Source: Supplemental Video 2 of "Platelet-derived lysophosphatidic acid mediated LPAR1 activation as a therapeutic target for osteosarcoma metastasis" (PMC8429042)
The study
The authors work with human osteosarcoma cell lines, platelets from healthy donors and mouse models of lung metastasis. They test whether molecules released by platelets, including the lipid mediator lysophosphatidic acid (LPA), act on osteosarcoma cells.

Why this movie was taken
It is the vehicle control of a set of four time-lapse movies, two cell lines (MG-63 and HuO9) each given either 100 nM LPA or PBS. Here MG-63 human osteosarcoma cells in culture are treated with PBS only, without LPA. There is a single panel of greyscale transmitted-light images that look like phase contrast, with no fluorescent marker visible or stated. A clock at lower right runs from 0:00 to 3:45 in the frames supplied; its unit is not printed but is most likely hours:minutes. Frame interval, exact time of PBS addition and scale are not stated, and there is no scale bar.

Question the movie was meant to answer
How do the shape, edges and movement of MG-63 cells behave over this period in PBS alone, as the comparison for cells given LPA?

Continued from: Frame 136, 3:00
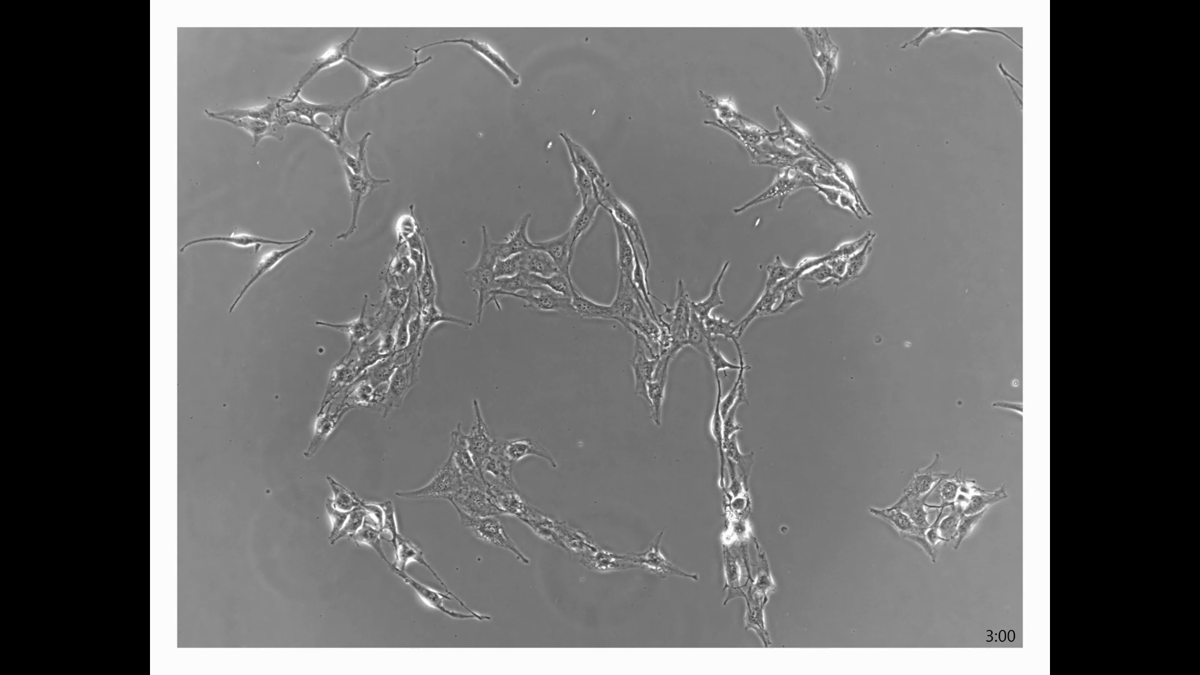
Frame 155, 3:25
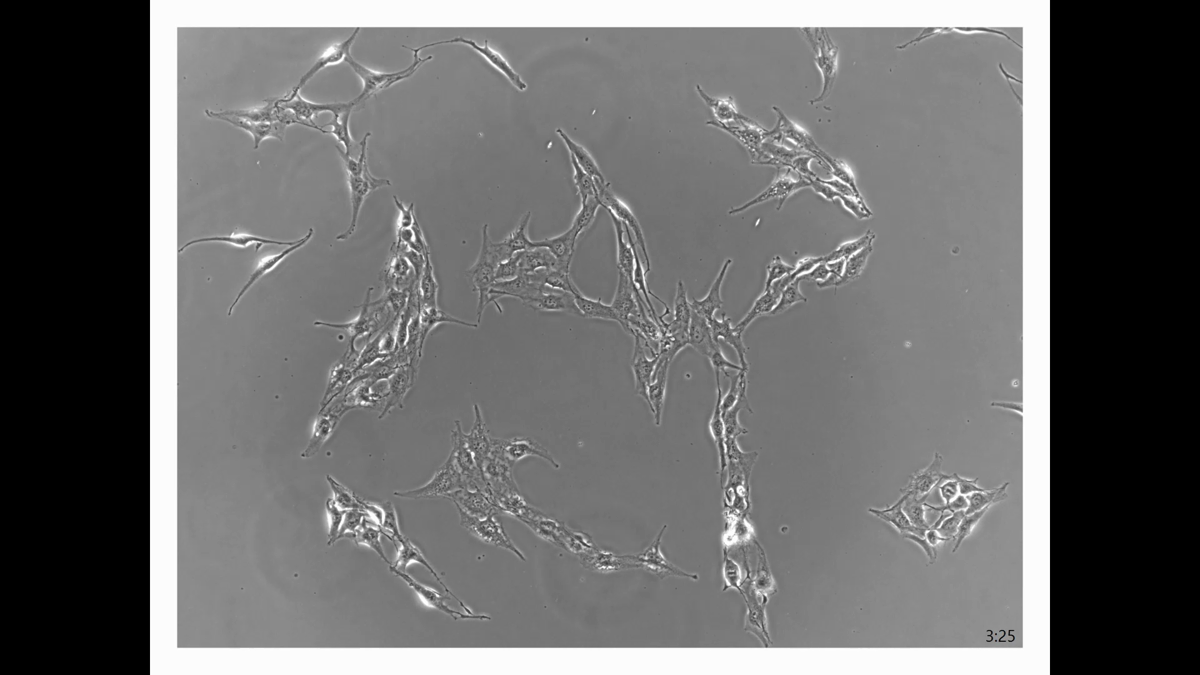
The bright, round cell at the tip of the left-hand cluster divides, which confirms its mitosis. It stays round until 3:05, becomes two bright lobes by 3:10, then dims, and by 3:25 narrower, flatter cells occupy the tip. Rapid cleavage followed by slower respreading matches the earlier divisions and again fits cortical relaxation with adhesion rebuilding, the daughters probably being guided by the cluster's edges.

In the compact island, the two new daughters flatten among their polygonal neighbours, and by 3:25 the cell beside them has rounded around a dark band. Low in the vertical cord, an elongated cell shortens into an oval with a similar band; both are probably metaphase plates. The bright mass above the oval still neither divides nor respreads. On the same cord's left edge, the spindle cell's lower end pulls up along its neighbours, probably rear detachment followed by actomyosin retraction.

On the left-hand cluster's side, a cell that has been pushing a thin process across bare substrate brings its tip up to a process from the central group by 3:20 to 3:25. Most other MG-63 cells keep their anchored positions, so PBS shows local remodelling and slow protrusion without marked net migration.

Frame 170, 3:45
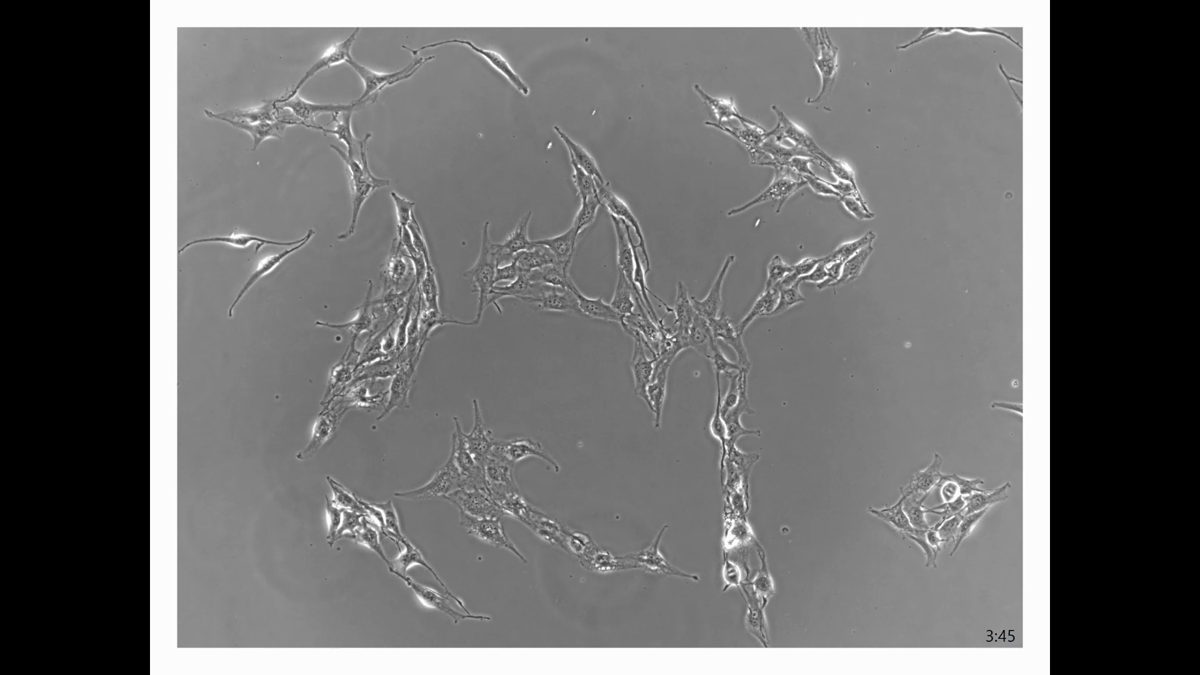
Two MG-63 cells wait in probable metaphase as the last-dividing daughters finish spreading. In the compact island, the banded cell among the upper polygonal neighbours gains a brighter, rounder rim around its dark central bar. The oval cell low in the vertical cord also keeps its band, but neither divides before the movie ends. About 20 minutes with a visible plate is not unusual here, since most earlier cells took 20 to 30 minutes from plate to cleavage. Higher on that cord's left edge, the spindle cell gathers into a thicker, brighter body with thin processes above and below; this could be early rounding or contraction. The bright mass between them remains unresolved.

At the left-hand cluster's tip, the cells lengthen and extend slightly outward, consistent with adhesion rebuilding and actin protrusion after division. On that cluster's side, the thin process and its partner from the central group merge into one continuous bridge by 3:35.

Most other MG-63 cells keep their layout. Over 3:45 in PBS, the baseline is therefore modest edge remodelling, slow protrusion by a few cells and repeated division; rounding and respreading in LPA-treated cells must be judged against that mitotic background.

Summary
MG-63 cells balance actin protrusion and actomyosin contraction against adhesion, and mitosis temporarily overrides that balance. At 0:00 they form cords and islands of spindle-shaped or polygonal cells. Until 0:15 only local edges remodel. Afterwards, cells repeatedly round, cleave and respread. Ten divisions can be followed: in the compact island (0:50, 2:50), vertical cord (1:05, 1:45, 1:55), upper-right cluster (1:45, 2:40), left-hand cluster (2:30, 3:10) and cord junction (2:35). Cleavage appears within one five-minute step and re-flattening takes about 15 to 30 minutes, consistent with fast RhoA-driven constriction and slower adhesion rebuilding. At 3:45 two cells probably hold metaphase plates.

Slow movement also accumulates. The upper spindle cell's body advances about a body length while its tail stays attached and lengthens. The central group's lower cell reaches the neighbouring cord by 1:25. Cell-covered area grows by roughly a fifth, from spreading and division together. No coordinated contraction or scattering occurs.

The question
In PBS, most MG-63 cells stay elongated or polygonal, with tapering processes and spiky edges. They adjust edges locally and largely keep their places; broad lamellipodia are not obvious. Comparing 0:00, 1:55 and 3:45 shows this stable layout and the slow exceptions. The strongest shape changes are mitotic, and each rounded cell that splits flattens again.

The movie answers the baseline question clearly in qualitative terms. It is one field, without scale or a pre-PBS period, and thin lamellae may escape notice. It cannot itself show what LPA does. In the companion LPA movie, of a denser field, many cells end as compact bright bodies with thin processes, a state not seen across this field; mitotic cells should be scored separately in both conditions.

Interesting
1. A cell on the left-hand cluster's side extends a thin process across bare substrate from the start, meets one from the central group at about 3:20 to 3:25 and forms a continuous bridge by 3:35. It may be guided by neighbours or simply explore. Extension and meeting are clear, a true junction and guidance are speculative. Test: track process directions against random expectation, and image membrane and cadherin labels.

2. Three neighbours in the vertical cord divide within 50 minutes, yet one stays round for about 70 minutes while most cells take 20 to 30 from plate to cleavage. Related cells may share cycle timing, and slow chromosome alignment may hold one at the checkpoint, or both could be chance. The timing is real here, its cause uncertain. Test: FUCCI and labelled chromosomes with lineage tracking across many fields.

3. The compact island loosens: an opening between upper cells is clear by 0:40, before the island's first cleavage, and several gaps and narrower arms exist by 3:45. Contractility may pull cells apart, and mitotic rounding may add to it, but cleavage cannot have started it. Gaps are clear; cause is a guess. Test: image N-cadherin and actin, comparing islands with and without mitoses, and with myosin inhibited.

